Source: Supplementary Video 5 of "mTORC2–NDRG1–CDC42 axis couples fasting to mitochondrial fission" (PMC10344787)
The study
The authors ask how fasting and lipid supply, acting through nutrient signalling (the mTORC2 complex, which contains RICTOR), relate to the shape, dynamics and respiration of mitochondria, using mouse liver and cultured cells.

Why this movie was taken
It is one of a set of three time-lapse films of NIH3T3 mouse fibroblasts treated with control siRNA, siRNA against Rictor, or siRNA against Dnm1l. This one is labelled siDnm1l: the siRNA targets the gene for DRP1, a dynamin-related GTPase, and it serves as a comparison condition. Cells were kept in serum-free medium for 30 min with MitoTracker Green, which stains mitochondria (green, the only channel), then imaged live. Single confocal planes, 63x objective; the methods give one frame per 13 s for single-channel films, over up to 10 min. This file has 16 frames, with no printed clock or scale bar. A white box outlines one region; the paper does not explain it, but it is probably the area enlarged in the figure.

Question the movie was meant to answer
How do individual mitochondria behave over a few minutes in these cells, and do any divide or join?

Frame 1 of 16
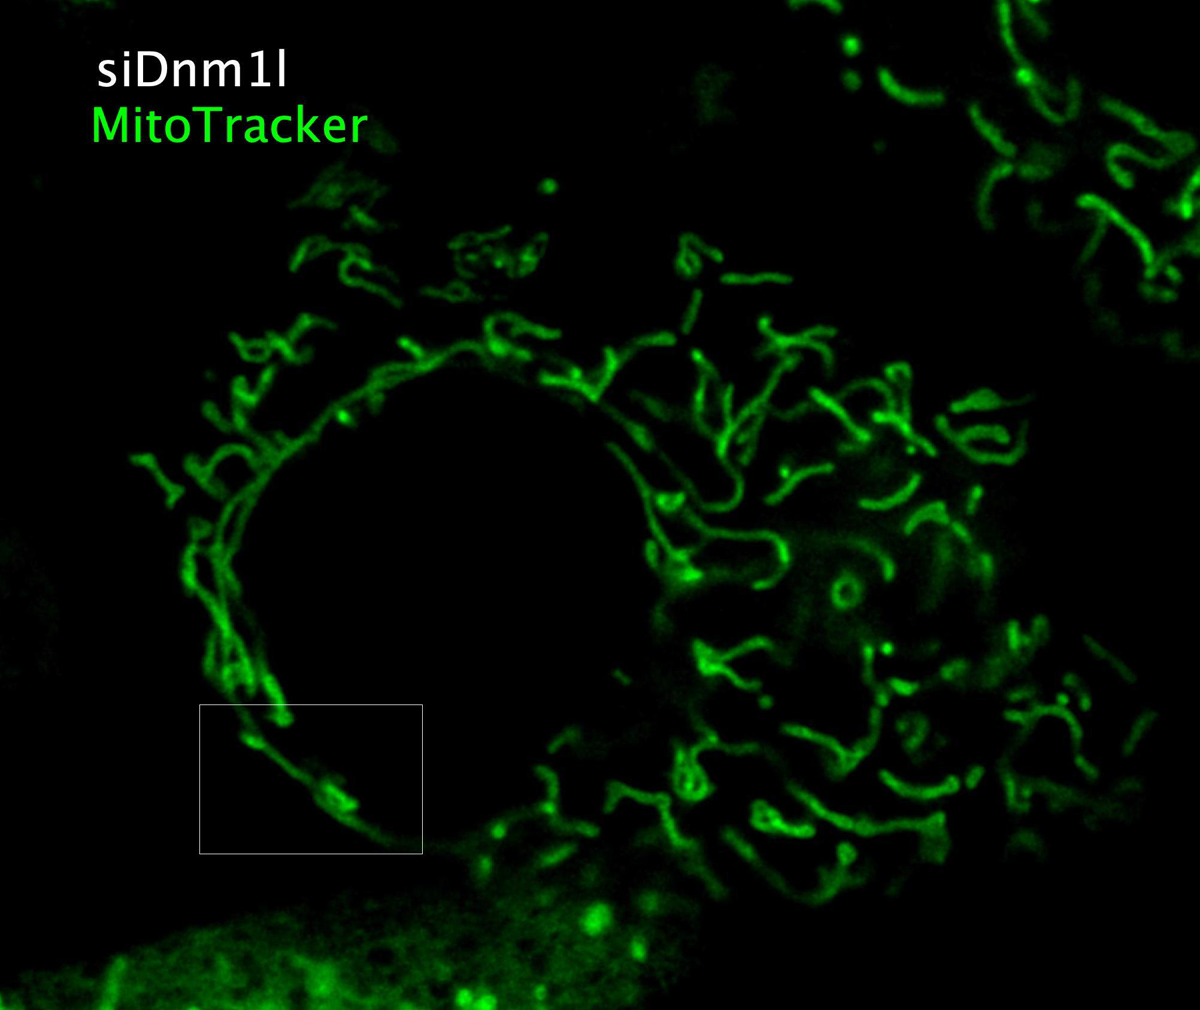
Mitochondria in this fibroblast form a population of tubules whose lengths depend on the balance between division and joining. In work on other mammalian cells, DRP1 is recruited from the cytosol by outer-membrane receptors such as MFF, assembles around sites often pre-constricted by ER and actin, and uses GTP to squeeze the tubule apart. Mitofusins join outer membranes and OPA1 joins inner ones, while motors on microtubules pull the tubules about. Silencing Dnm1l should weaken division while leaving fusion running, so the film tests whether tubules still split, and gives a reference for the Rictor knockdown.

At the start, the mitochondria are mostly smooth, evenly stained tubules. Long ones wrap the unstained nucleus, and others extend into the cytoplasm beside it as hooks, branches and at least one closed ring. That fits reduced fission, but short rods and a few dots remain, so the network is not fully hyperfused; the knockdown may be partial, and in a single confocal plane a long tubule dipping out of focus looks short. The boxed stretch holds a thin tubule with a thicker, possibly folded portion along the nuclear edge. A neighbouring cell stains diffusely with bright blobs, perhaps because it is unhealthy, so I would not judge the knockdown by it. One frame cannot show division or fusion.

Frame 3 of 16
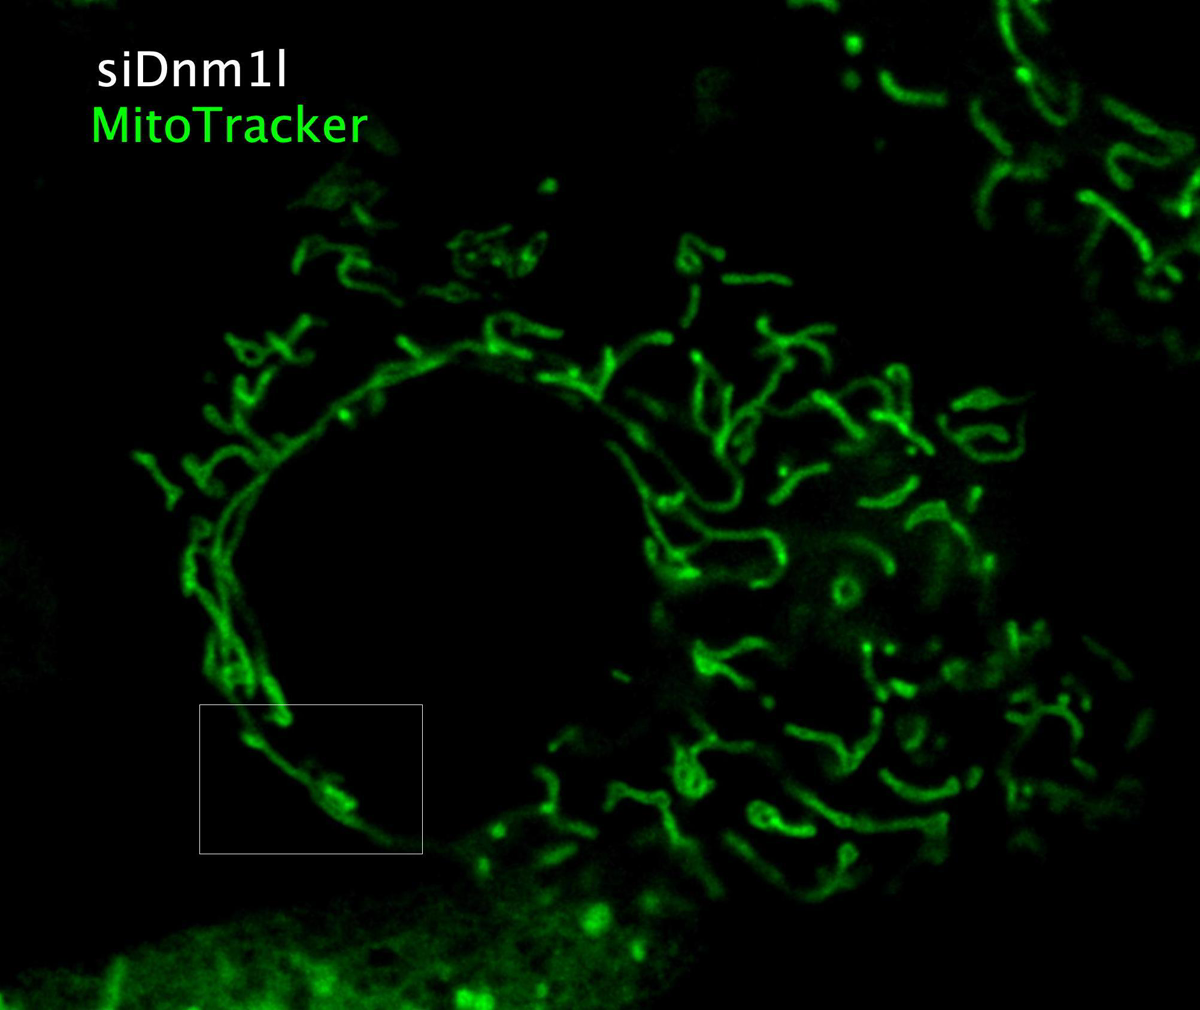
Over about 26 s the mitochondria mostly hold their positions, wriggling slightly at their tips and bends. The long perinuclear tubules, the closed ring and the boxed tubule with its thicker portion all keep their basic form. That suggests most are held by cytoskeletal or ER contacts, with little long-range motor transport.

One place deserves watching. In the cytoplasm beside the nucleus, below the ring, a beaded upright tubule nearly or actually met the arm of a V-shaped mitochondrion at a narrow point; a dark gap now separates them, and it has widened slightly. This could be fission by residual DRP1, but two touching, unfused ends drifting apart, or a thin bridge leaving the focal plane, would look the same. MitoTracker cannot show whether they shared a matrix. I see no convincing fusion. Such a short interval, with one ambiguous separation, fits low division but cannot establish its rate.

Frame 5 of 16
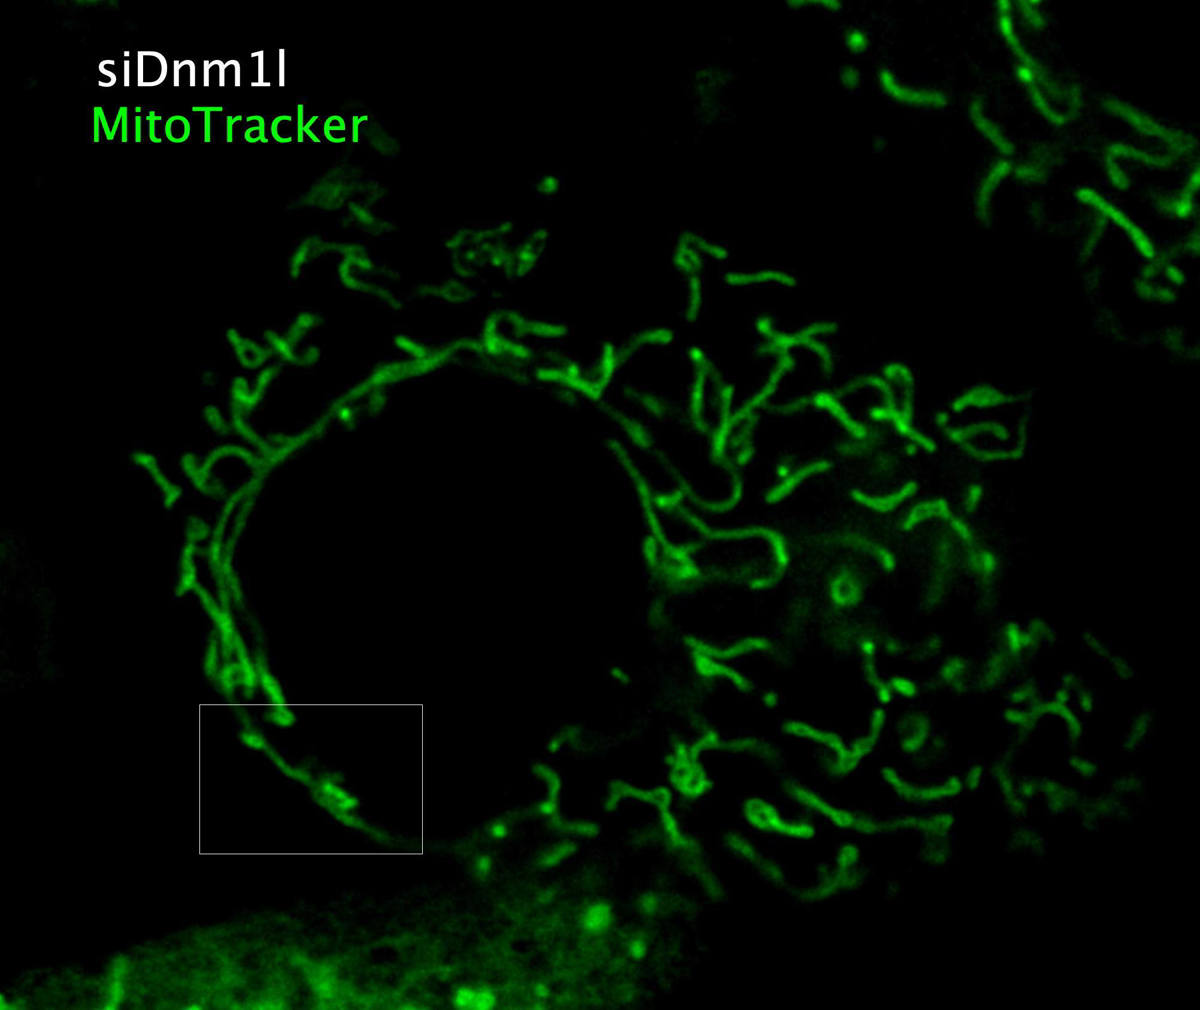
The mitochondria mainly reshape in place over these 26 s, bending and sliding a short way without clear division, as expected if division is weak but cytoskeletal forces still act on them. The clearest change is in the V-shaped mitochondrion beside the nucleus: its compact apex opens into two more distinct arms, and the upper arm's tip now extends past the bright corner. It may be two overlapping tubules sliding apart rather than one branched organelle, and a scission at the apex cannot be excluded.

The beaded tubule and the V arm below the ring stay apart without retracting further, so they have not rejoined, but this does not reveal whether they were ever continuous. Above the nucleus, a short rod has edged up to a hooked tubule and nearly touches it. That could precede fusion, but contact alone does not show that membranes have merged. The ring and the boxed tubule persist, the latter's thick part flexing slightly.

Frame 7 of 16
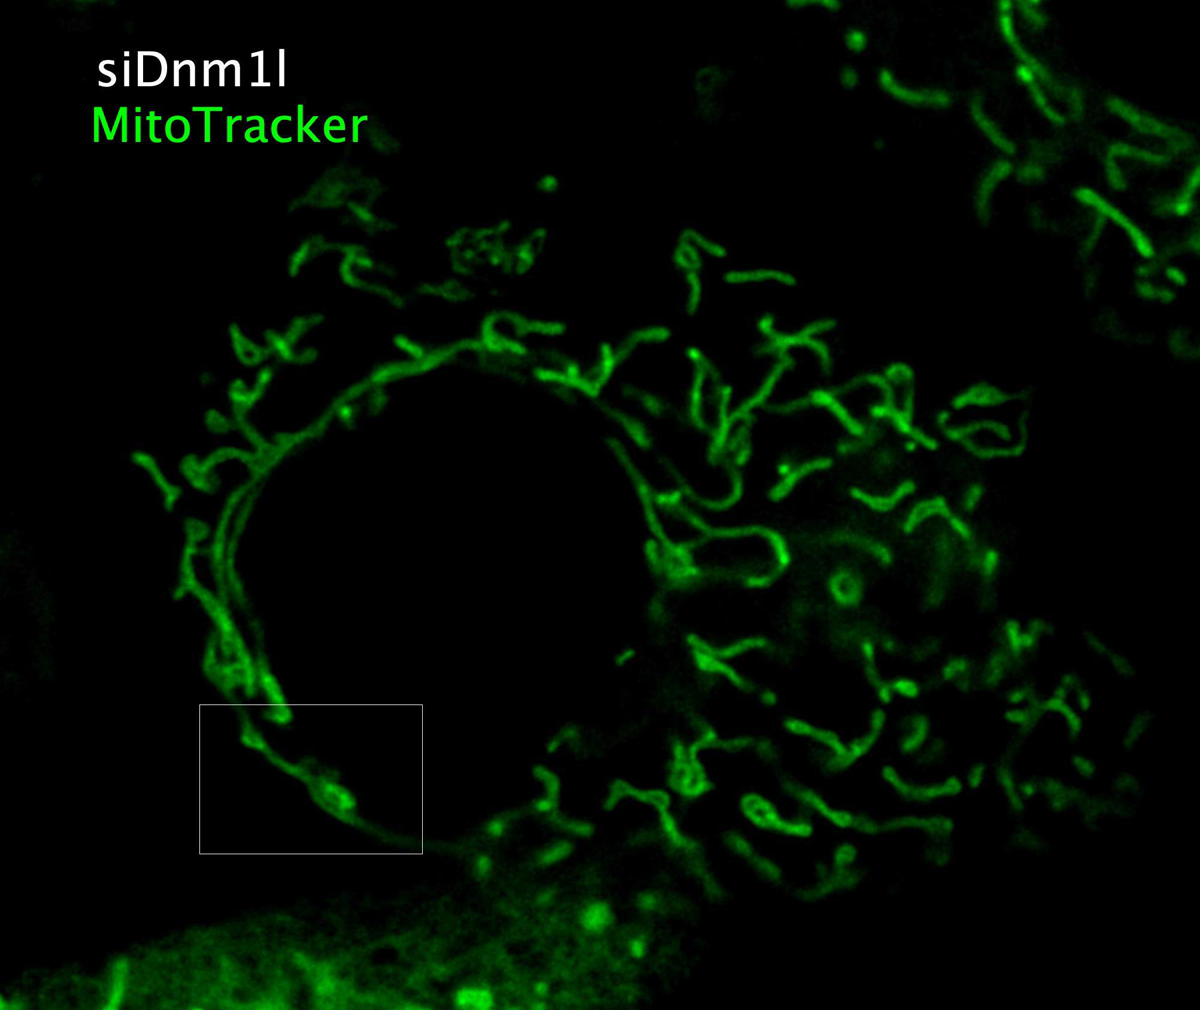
The mitochondria are still changing shape more than number: over about 26 s tubules bend, fold and pivot, but none clearly divides. In the boxed tubule, the thicker portion shortens a little, from nearly three times as long as wide to about two and a half, and its dimmer centre becomes clearer, while thin tubule still leads into it from both sides. So small a change is more likely flexing than a new swelling. The thick part could be a tight loop or a local dilation; bulges on hyperfused tubules are known from other cells in which DRP1-driven fission is inhibited (PMC10638388), but one focal plane cannot tell these apart.

The lower arm of the V-shaped mitochondrion now reaches thinly toward a neighbouring dot, nearly closing their gap. That may be an approach before fusion, or a thin connection coming into focus, so I would not call it a join yet. On the far side of the nucleus, an arched tubule has flattened, and a short isolated rod by the nuclear edge has swivelled, probably pushed or pulled by the cytoskeleton. The ring persists, and the beaded tubule remains separate from the V arm.

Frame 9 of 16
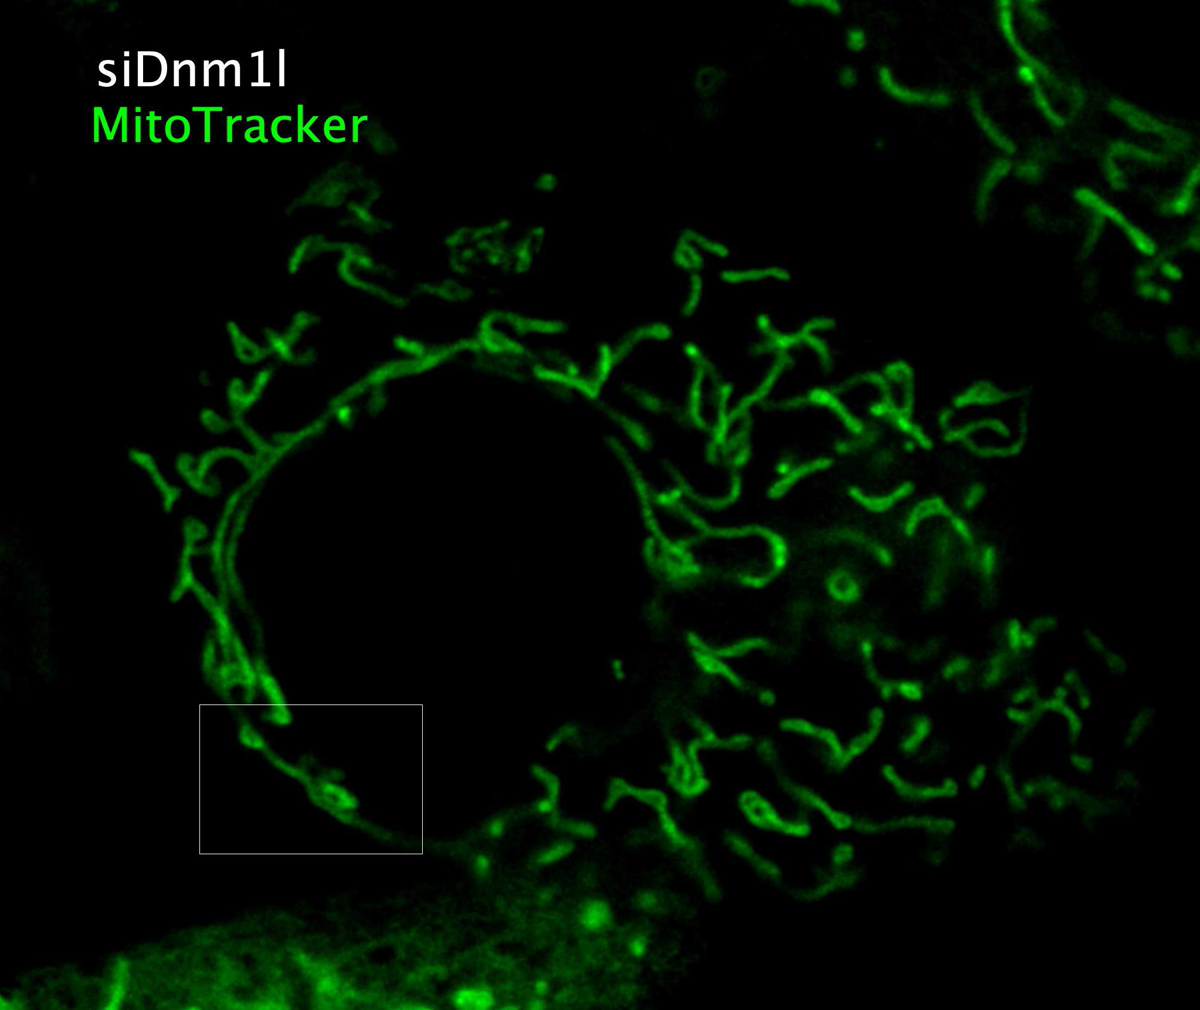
The network is still mostly stable, but two connections now weaken, so fission may not be fully blocked. The first is in the box. Since the start, a faint strand has run from the bulb at the upper end of the boxed tubule up to the tangle along the nuclear edge; over this interval its signal drops by about 40%, while the bulb itself does not fade. Residual DRP1 could be thinning this link, or the strand could be retracting or leaving the focal plane.

The second is below the V-shaped mitochondrion, where the side arm of a compact perinuclear cluster seemed to run on into a long tubule. A narrow gap is clear between them by the midpoint of this interval and persists. A cut, two abutting tubules pulled apart, or a link tilting out of the plane would look the same.

The isolated rod by the nuclear edge keeps swivelling until it stands upright and shows two lobes, but it already had two lobes in several of the earliest frames, so this is not evidence of a new split. Below the ring, the bead at the foot of the beaded tubule dims and abuts the short rod beside it, a contact that could precede fusion. The V's lower arm still reaches its neighbouring dot without clearly merging.

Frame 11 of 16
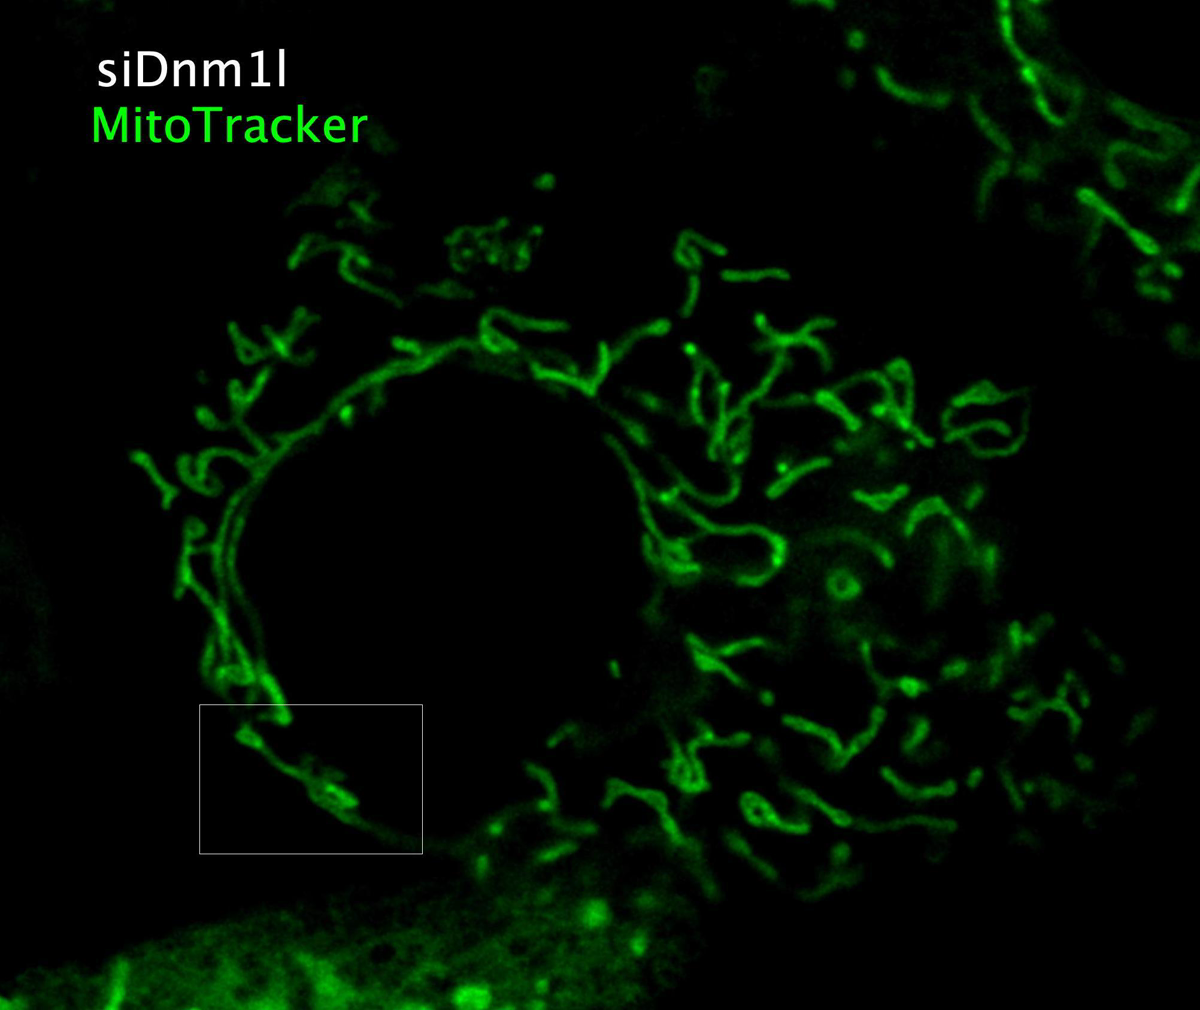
The boxed tubule loses its visible upper connection in this interval: the faint strand from its end bulb to the perinuclear tangle sinks to background within about 13 s and stays gone, while the bulb keeps its brightness. This is now a better division candidate than the others, but the whole strand vanishes rather than one neck, so retraction or a tilt out of the focal plane would also explain it. The bulb, now with a dim centre, faces a stub on a neighbouring perinuclear tubule across a narrow dark gap.

Below the ring, the foot of the beaded tubule now runs without a visible gap into the short rod beside it. It could be a fusion, or two tubules pressed together closer than the microscope resolves. The foot briefly comes nearer the V arm it had left, without a clear rejoining.

Other candidates weaken. The isolated rod by the nuclear edge is again a single body, so its two lobes did not separate. At the gap below the V-shaped mitochondrion, the near end of the long tubule is only a faint patch, so loss of focus is as plausible as scission, especially since peripheral tubules on that side of the cell are also fading. The V's lower arm still stops short of its dot. In the cytoplasm beside the nucleus, a smoothly curved tubule has buckled into a shorter, angular form. The ring persists.

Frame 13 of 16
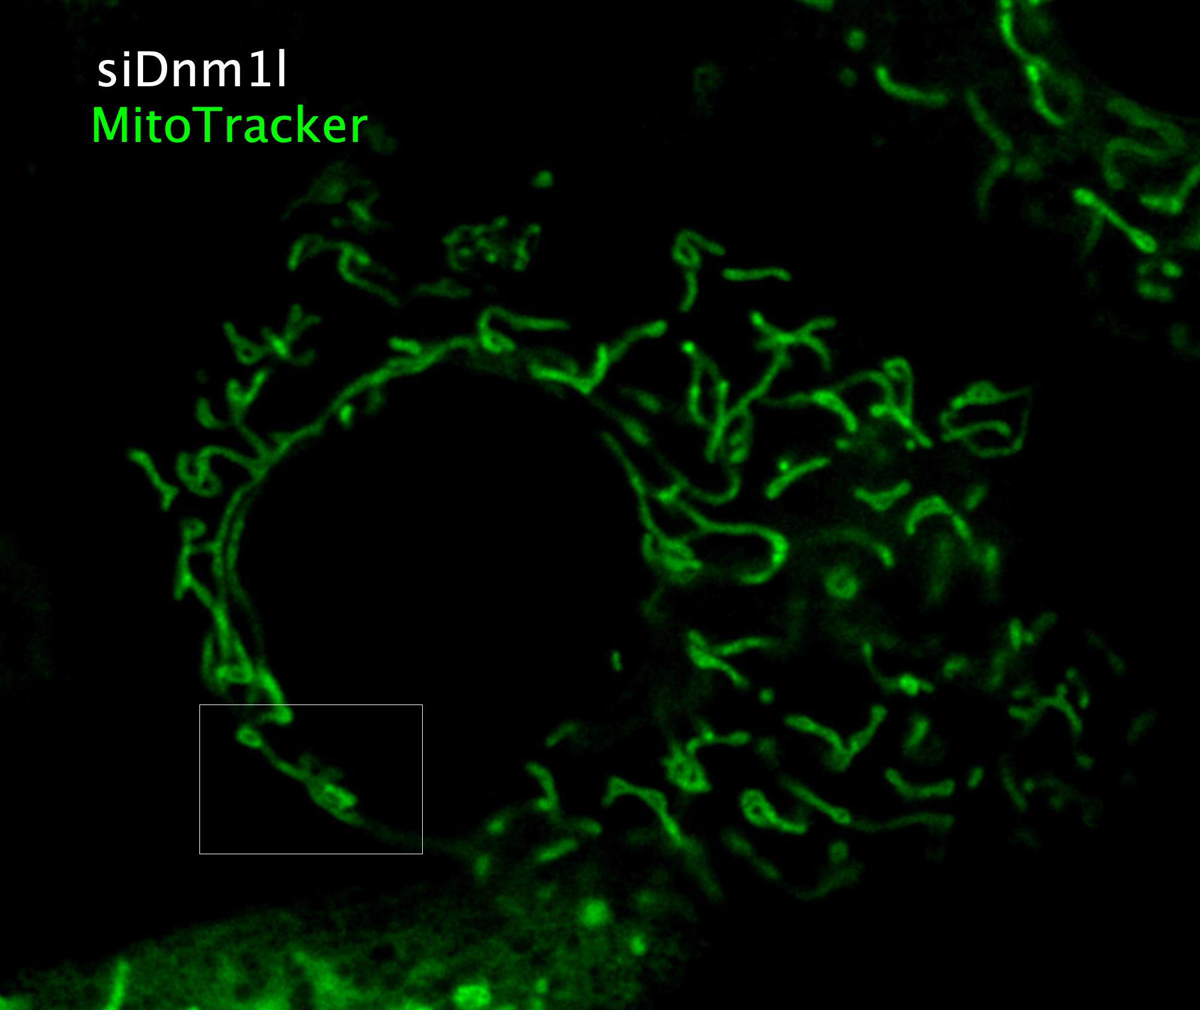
The boxed tubule appears to change partners: within about 13 s of the previous frame, the bulb at its upper end is joined by a thin bridge to the neighbouring perinuclear tubule, and the bridge is still there one frame later. The dark gap between them has filled with signal about as strong as the strand the bulb lost earlier. This is the best candidate for joining so far, and it is what running fusion would produce when fission is weak. In HeLa cells and mouse embryonic fibroblasts, fission followed by fusion was the commonest of the paired patterns counted (PMC3359327). But a stub already pointed from the neighbour toward the bulb, so close contact, or a bridge entering the focal plane, cannot be excluded, and a uniform stain cannot show mixing.

Elsewhere the mitochondria stay close to where they were. In the cytoplasm beside the nucleus, a thick, nearly straight segment bows into an arc while the thin tubule leading into it stays in place, flexing without breaking. The ring's open centre fills in noticeably, either because the ring is tightening or tilting or because it is leaving focus. The isolated rod still swivels as a single body, and the V's lower arm ends short of its dot. The swelling in the box keeps thin tubule on both sides, so it has not become a cut site.

